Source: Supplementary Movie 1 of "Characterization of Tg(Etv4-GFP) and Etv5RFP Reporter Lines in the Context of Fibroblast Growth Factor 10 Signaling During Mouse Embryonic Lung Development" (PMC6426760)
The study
The authors describe two mouse lines with fluorescent reporters for the transcription factors ETV4 and ETV5, and test how these reporters relate to the growth factor FGF10 in the early lung, which forms by repeated branching of epithelial buds.

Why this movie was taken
To follow the Etv4 reporter live in a branching lung. An E12.5 Tg(Etv4-GFP) lung was cultured on a porous membrane on medium and imaged on an inverted microscope. Green is GFP fused to part of ETV4, made from a randomly inserted, non-functional transgene; grey is brightfield (label: Overlay). One panel. The caption gives 24 h; the text links it to the period before an FGF10-blocking antibody was added. "24h" is printed on both the first and last frames, so it is probably not a running clock; the frame interval is not given. The white arrow is not explained. Scale bar 100 µm.

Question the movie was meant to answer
Where in the lung is ETV4-GFP seen, and does its brightness or position change as the lung grows in culture?

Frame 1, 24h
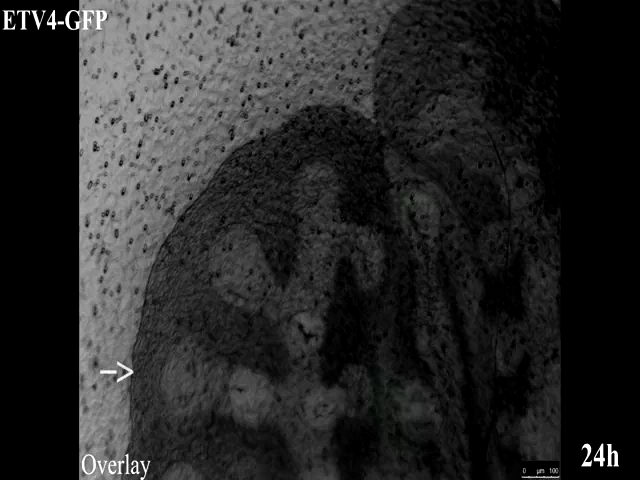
This is an embryonic mouse lung explant, in which epithelial tubes branch inside a mesenchyme covered by a thin mesothelium. From other work, distal mesenchyme secretes FGF10, which activates FGFR2b on nearby epithelium; the resulting ERK signalling switches on Etv4 and Etv5, most strongly at bud tips, and helps drive bud outgrowth. Epithelial SHH restrains Fgf10 in the mesenchyme, helping to keep growth local. The ETV4-GFP fusion should therefore mark epithelium responding to FGF, although its random insertion means nearby sequences could alter its expression, and a stable fusion protein could outlast the signal. The movie asks whether this response changes or moves as the explant grows, before FGF10 is blocked.

The lobe has already branched: several rounded, paler epithelial buds sit within denser mesenchyme, some with a narrow, dark slit that is probably the lumen. The buds near the lobe's outer margin are broad, separated from it by a thick layer of mesenchyme into which they could grow. ETV4-GFP is barely detectable, with a faint patch in the rounded end of an elongated structure, probably an epithelial tube, beside the neighbouring tissue, and perhaps a weaker haze deeper in the lobe. Most buds show no clear signal, which could mean low reporter expression or weak detection through thick tissue.

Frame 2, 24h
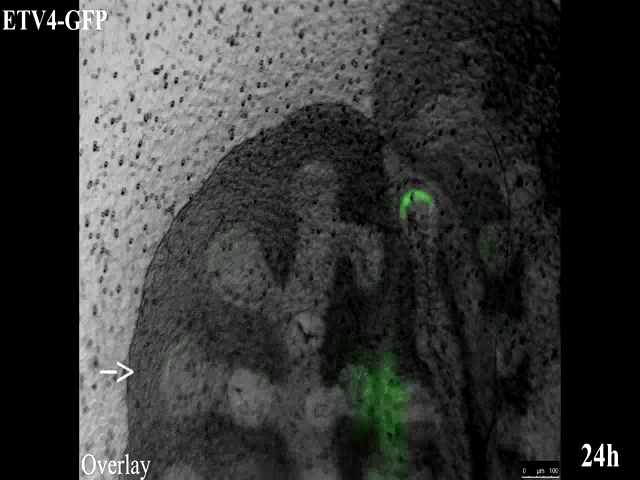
The epithelium at the bud tips now shows a spatially restricted ETV4-GFP signal, as expected if FGF signalling is focused at the growing ends. The faint patch in the elongated tube has become a bright crescent capping its rounded tip, while the stalk behind stays dark. Much fainter signal appears in the outer parts of the two buds nearest the lobe's lateral margin and in the adjoining tissue. FGF10 from the facing mesenchyme probably drives this through FGFR2b and ERK, but the movie does not show the ligand.

The deep haze has also become a strong, diffuse patch. It could be overlapping buds out of focus, proximal epithelium retaining stable fusion protein, or expression imposed by the transgene's insertion site.

The pattern is informative, but the sudden gain probably is not. It comes within a single frame, about 18 minutes if the movie spans 24 h, which is short for new transcription and GFP maturation. The cell-free membrane brightens by about a quarter in the same step, so the imaging or display changed too. The buds keep the same arrangement and the lateral margin moves out by less than 10 µm.

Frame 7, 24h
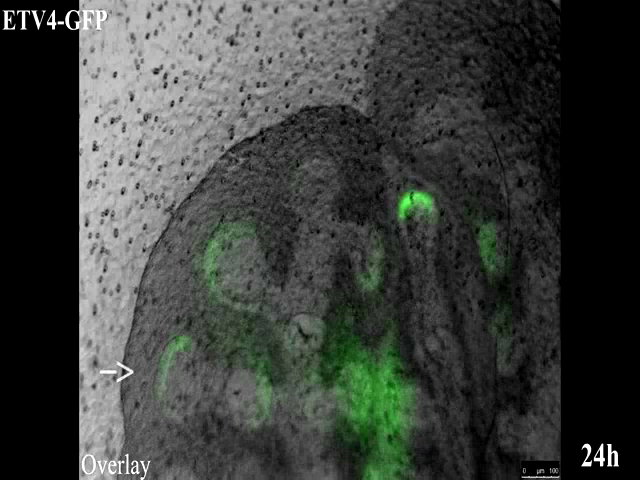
More buds now show an FGF-type response, each in the epithelium of one curved face rather than around its whole wall. ETV4-GFP forms crescents on the outward faces of the two lateral buds, while deeper buds have theirs on the medial side. These differing orientations suggest that local signals around each bud, probably including mesenchymal FGF10, set the pattern. The apical bud and the elongated tube's stalk remain nearly dark, so a uniform rise in imaging gain cannot explain the pattern.

The signal rises quickly and then pauses in every labelled bud at once. Unrelated buds would hardly reach a balance of reporter synthesis and loss together, so the shared timing is more likely the image settling after the first jump. The deep patch spreads, with diffuse signal between buds. This may be out-of-focus epithelium, but in other lungs mesenchyme also receives FGF signals, through FGF9 and mesenchymal FGFRs (PMC12384526), so a mesenchymal response is possible.

The lower lateral bud and the lobe margin shift slightly outward together, consistent with growth or flattening of the explant; no new branch is evident.

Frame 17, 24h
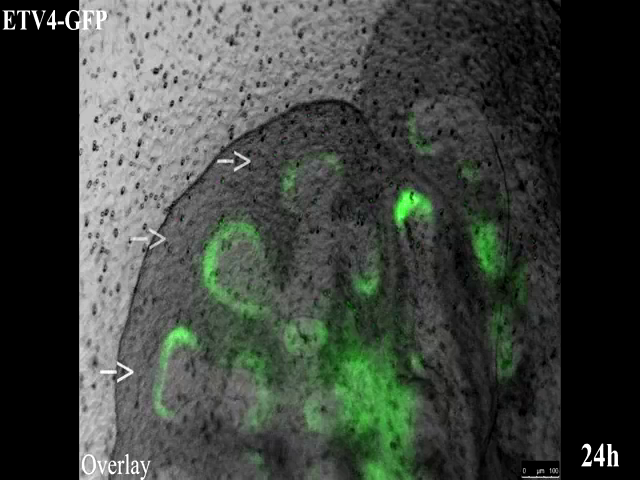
The FGF-type response is now switching on in buds that had lagged, so the distal epithelium responds bud by bud. The apical bud, nearly dark before, gains ETV4-GFP on its distal wall after the lateral buds have brightened, and a bud near the apex of the neighbouring lobe follows last. The apical arc is weaker in its middle; two response domains can precede a tip split, but no cleft is visible.

The lateral buds' crescents strengthen into continuous bands along their outer walls, while their centres and the elongated tube's stalk stay dark. This supports an epithelial response facing distal mesenchyme, though sharper focus may contribute. The small round profile with a lumen is labelled around its wall, perhaps a tip seen end-on. The hook-shaped bud on the medial side of the lobe's central stalk instead keeps its signal mainly at its rounded end, so domains can shift.

The pause was brief: the tips are brightening again, while the deep patch gains little. The lobe margin moves outward by roughly 20 µm beside the lower lateral bud, consistent with modest growth or flattening.

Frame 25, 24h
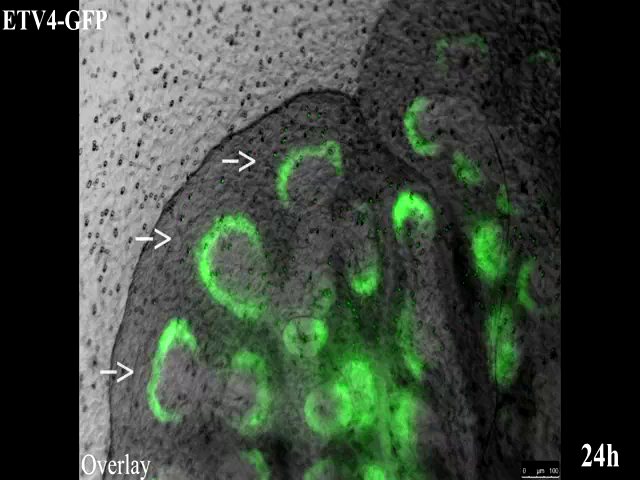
The distal epithelium now responds to FGF in nearly every bud in view, and the explant is growing or spreading. The apical bud's weak middle fills in early, making one continuous ETV4-GFP arc, so the two domains I noted look like uneven onset rather than preparation for a split. The neighbouring lobe's apical bud brightens, and last of all a bud farther out gains a faint arc. The lateral buds' outer walls strengthen while their centres stay dark.

The labelled walls and the lobe margin advance outward together, leaving a similar mesenchymal layer between them. That probably keeps the tips near their FGF10 source, although flattening on the membrane could contribute.

The deep patch gradually resolves into rounded, labelled profiles, one ringing a lumen, which brighten more than the haze between them. Much of that signal is therefore probably epithelium that flattening or focus has made clearer, which weakens my suggestion of a mesenchymal response. The haze itself has not faded, so the suggestion is not excluded. No new cleft is evident.

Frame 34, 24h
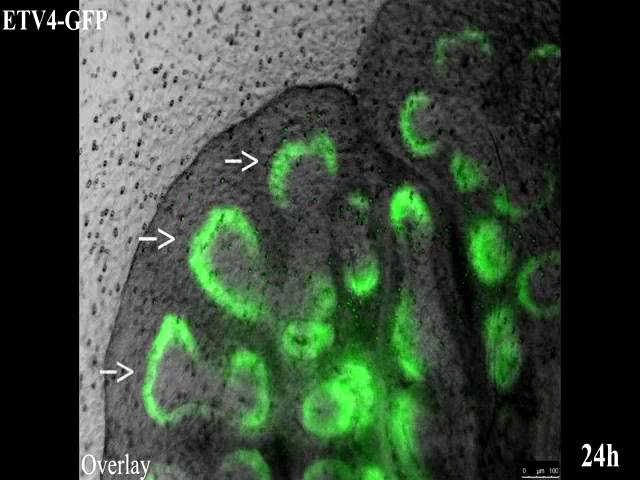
The distal epithelium keeps its FGF-type response while the buds change shape, so signalling and growth now appear together. The upper lateral bud's outer wall changes gradually from a smooth curve to a blunt point, a shape change that simple spreading would not produce. The wall and the lobe margin beside it advance by a similar amount, so about 150 µm of mesenchyme still separates them. The lower lateral bud's outer face stays flattened between two corners. Flattening can precede a tip split, but its ETV4-GFP band remains continuous, with no cleft.

Label also extends along that bud's lower wall toward the labelled bud on its medial side, and the pale region between them looks continuous. They are probably opposite ends of one epithelial structure rather than separate buds, with an unlabelled middle, as expected if FGF response is confined to tips.

The small lumen-bearing profile brightens on its medial side and then widens there, from outgrowth or an overlapping bud. Late responders continue to appear: a patch strengthens above the central bud, and fuller arcs form in the neighbouring lobe.

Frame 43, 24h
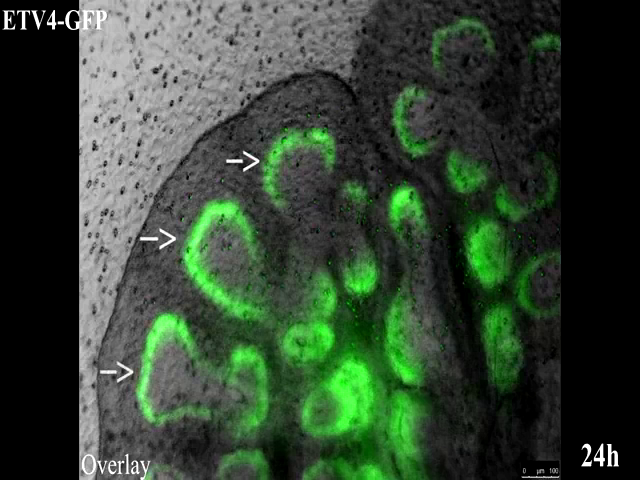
The explant is now mainly expanding, while the FGF-type response keeps its established pattern in the distal epithelium. The lobe apex and the apical bud both advance by roughly 30 µm, so the mesenchymal layer ahead of that tip changes little. Mesenchymal proliferation, tip outgrowth or spreading on the membrane could all contribute to this joint movement.

The apical bud broadens slightly and its ETV4-GFP becomes uneven: the medial shoulder brightens while the middle of the arc begins to dim. The outline there is still almost smooth, so the response may be parting before the wall folds, although the middle was also late to fill in. The lateral buds' labelled walls move outward, with their inner regions still dark. The lower lateral bud's label now runs more clearly along its lower wall, supporting one epithelium with its medial end; its flattened face still has no cleft.

In the elongated tube's tip, label weakens on the medial side, while the small profile's lumen becomes less distinct; tissue shifting through focus could explain both. A bud farther out in the neighbouring lobe gains a fuller arc.

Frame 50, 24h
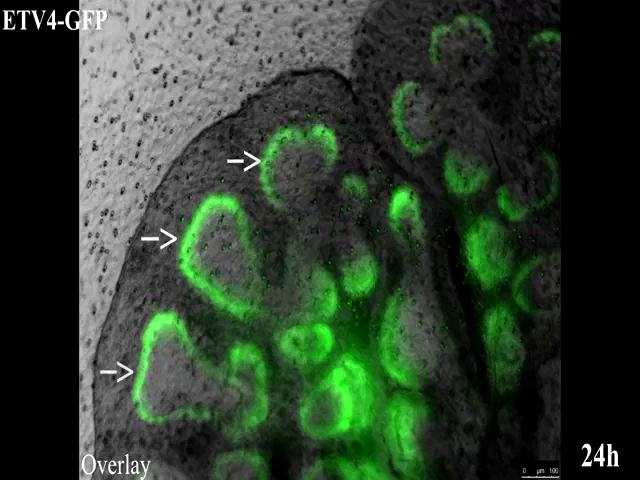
The apical bud now appears to be starting to split at its tip, while the lateral buds keep advancing. Its ETV4-GFP arc gradually develops a shallow dip at the middle, leaving two labelled shoulders that curve outward on either side. That revives the tip-split reading I set aside when the arc filled in, although this is only an early indentation. In other lung work, bifurcating tips grow on both sides while the centre lags, so the two shoulders may become daughter tips.

The labelled outer walls of both lateral buds move outward with the lobe margin, and their unlabelled interiors enlarge. The lower bud's outer face stays flat and uncleft.

ETV4-GFP fades along the upper bud's medial wall but persists on its outer wall, consistent with a response that drops away from the growing tip. Several arcs in the neighbouring lobe also thin and dim; tissue moving through focus is as likely there as weaker signalling.

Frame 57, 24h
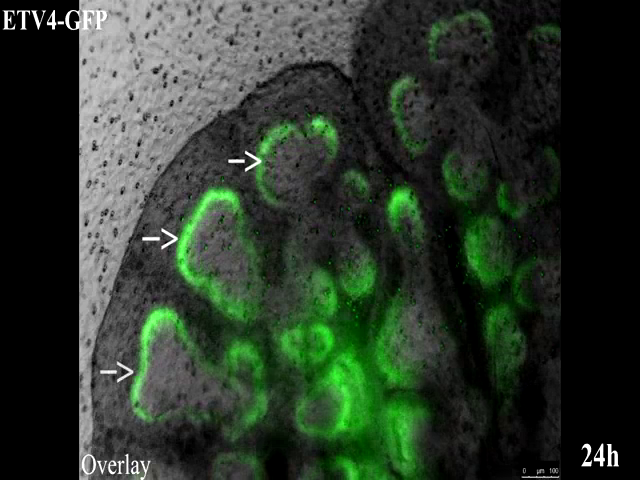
The apical tip is now bifurcating more clearly, and the upper lateral bud begins to fold too. The apical dip narrows into a small notch between two rounded shoulders, both still labelled and advancing about as far as the mesenchyme ahead. This supports the tip-split reading, with ETV4-GFP brightest beside the notch on the medial shoulder. The upper lateral bud's lower outer wall, previously smooth, gradually bends inward, separating its strongly labelled outer end from a weaker, more diffuse lower end. This could be the start of a cleft between two growth domains, probably from uneven outgrowth or local resistance by mesenchyme or matrix, neither of which is visible here.

The lower lateral bud keeps strong label on its outer face, now very slightly concave, while its lower wall fades. Response thus seems to concentrate at the outer corners and face. Dimming in the medial end and neighbouring lobe is more ambiguous, since bleaching or focus could contribute.

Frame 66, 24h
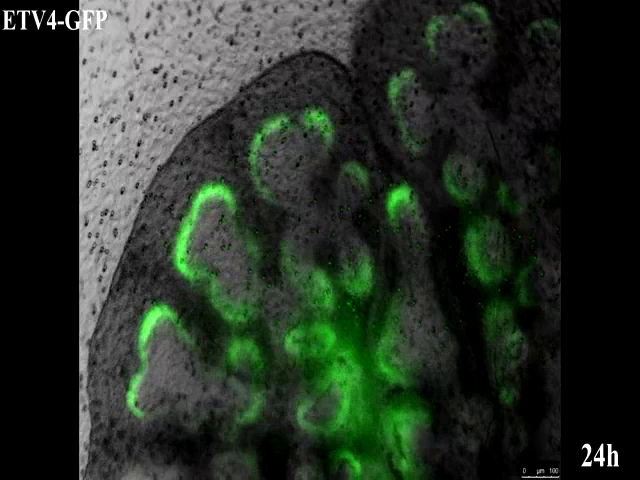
Branching now involves all three buds along the lateral margin, and the FGF-type response is dividing with the tips. The lower lateral bud's flattened face gradually folds inward, making two rounded ends; ETV4-GFP stays strong on each but thins in the fold, to about half its level on the weaker end. Its earlier flattening therefore does look like preparation for a split. The apical bud's shoulders remain labelled on either side of a nearly dark notch. In the neighbouring lobe, the bud farther out splits its arc in the same way into two labelled shoulders, while the nearer bud keeps label mainly at its distal end.

The upper lateral bud divides unequally: its cleft deepens between a bright outer domain and a weaker, rounder lower one. In other E12.5 mouse lungs, nascent daughter tips have more active ERK than the cleft, and cleft cells move more slowly (PMC6156511). Smooth muscle patterning also influences bifurcation there (PMC9536751), but neither muscle nor FGF10 is visible here. Reduced label in the folds could reflect lower FGF signalling or wall tilting out of focus.

Label also retreats toward the elongated tube's end and fades from the lower bud's lower wall, sharpening tip restriction. The lobe margin keeps advancing, so growth continues alongside splitting.

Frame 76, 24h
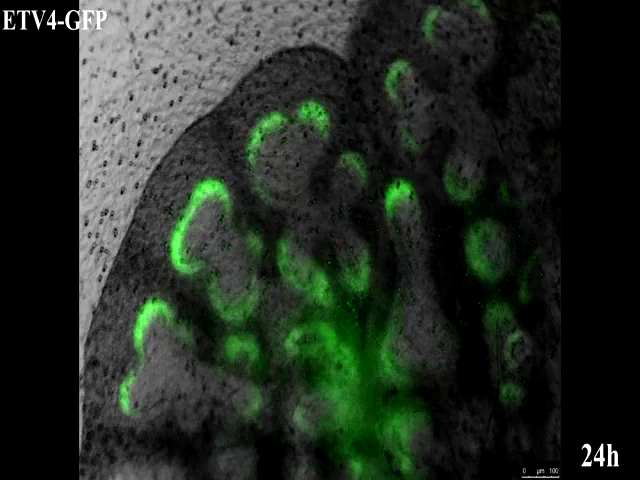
The paired tips are becoming separate response domains, because epithelium in the folds and flanks loses ETV4-GFP while the daughter tips keep it. In the lower lateral bud, the label bridging the fold gradually thins to a trace. The apical bud's label fades from its lateral flank while both shoulders, which continue outward, hold or slightly regain brightness. Fading flanks beside tips that are not fading argue against bleaching alone; cells left behind probably receive less FGF10 and lose the fusion protein slowly.

In the upper lateral bud, the bright outer domain curls into the cleft, and the lower domain gains a clearer rim. That lower domain now looks like a rounded bud with its own response, still weaker than the outer one. On the same bud's medial wall, a small separate patch of label becomes distinct, perhaps a new side bud or one overlapping it. A central bud also strengthens along its lateral wall, so new responses still arise.

Deeper, the lumen-bearing profile dissolves into haze, probably as it leaves focus. The lobe margin and lateral tips advance together by roughly 15–20 µm.

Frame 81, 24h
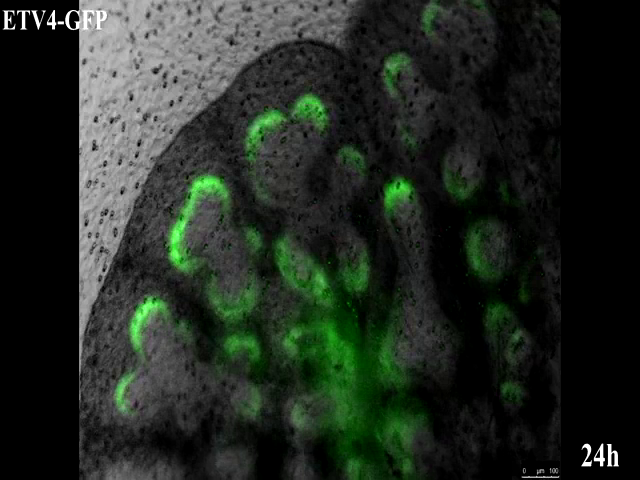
The lower lateral bud has now formed two separate daughter tips, each with its own FGF-type response. Its fold gradually deepens to roughly 40 µm and loses nearly all its ETV4-GFP, while the lower tip advances and its label curls into the fold as a rounded cap. The upper tip also moves outward, so the cleft probably deepens mainly because both tips outgrow the epithelium between them.

The apical bud follows the same course: its medial shoulder rounds up and advances with the lobe apex, and the notch beside it becomes more distinct. In the upper lateral bud, the outer domain's wall is now nearly straight, and its label has gradually thinned midway to about two-thirds of that at its two bright ends. This resembles the flattening that preceded the lower bud's split, so a second division may be starting, but the band remains continuous and no cleft is visible.

The apical and upper lateral tips keep their brightness, while the lower lateral bud's two tips and several deeper buds dim slightly. Uniform bleaching would not spare some tips; local focus or weaker signalling could explain the dimming. The tip pattern persists.

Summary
In the embryonic lung, mesenchymal FGF10 is known to activate FGFR2b and ERK signalling in nearby epithelium, inducing Etv4 and promoting bud outgrowth. ETV4-GFP should report this response, with some delay because the fusion protein must accumulate and decay. The movie spans about 24 h by its caption, but "24h" is printed on every frame, so only the order of events is known.

At first, ETV4-GFP is barely detectable. Early on, it appears in the elongated tube's tip and the lateral buds, then in the apical bud and neighbouring lobe. By mid-movie, most buds have labelled distal walls, while the lobe expands. In the second half, the apical bud notches and the two lateral buds fold. By the end, the apical and lower lateral buds each have two labelled tips, with little label in the folds and flanks; a bud in the neighbouring lobe splits similarly. The lobe apex advances roughly 170–190 µm overall. Flattening may contribute, but bud and margin keep a similar distance, and the mesenchyme becomes darker in the second half, which simple thinning would not predict.

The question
The movie answers this partly. Location is clear: ETV4-GFP is strongest in the distal epithelium and low in stalks and bud interiors. A mesenchymal contribution to the deep haze cannot be excluded. Position also changes clearly: continuous distal bands at mid-movie give way to paired caps at the end, as the label follows the new tips.

Brightness rises strongly until mid-movie, then falls unevenly. From then to the end, the two lateral buds' main tips lose little more than a tenth at most, while the deep patch loses nearly half and the medial end of the lower lateral bud about half. The apical shoulders even recover slightly while their flank fades, so bleaching alone cannot explain the pattern. Focus and tissue thickness may still contribute, and the very first jump coincides with a change in the brightfield, so it should not be read as induction. The companion ETV5-RFP movie, timed over 23 h, brightens almost throughout without this later fall. FGF10 is not shown, so the movie does not establish what drives the changes.

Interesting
1. Response and shape do not part in one fixed order. In the apical bud, label in the middle of the arc begins to dim while the outline is still smooth, and the notch follows. In the lower lateral bud, the face flattens under a continuous band, then label fades and the fold deepens together. In mesenchyme-free lung epithelium, ERK activity rises with tissue curvature (PMC11364422), so shape could also feed back on signalling. Confidence is moderate for the lower bud and low for the apical one, whose middle was also slow to fill in; a stable fusion protein could also hide an earlier drop. A fast ERK biosensor, imaged in 3D with membranes, could establish the order.

2. Buds become labelled at different times, with the apical bud after the lateral ones. This could reflect local FGF10 supply, epithelial competence or recovery from dissection. Confidence is moderate for the sequence and low for the cause. Paired Fgf10 and Etv4 in situ hybridisation at successive times, or uniform FGF10 exposure, could separate these.

3. The upper lateral bud divides unequally, keeping stronger label in its outer domain. Unequal FGF exposure or mechanical constraint might set daughter-tip size. Confidence is low, since the weaker domain may lie out of focus. Volumetric imaging with a smooth-muscle reporter, plus local FGF10 beads, could test this.

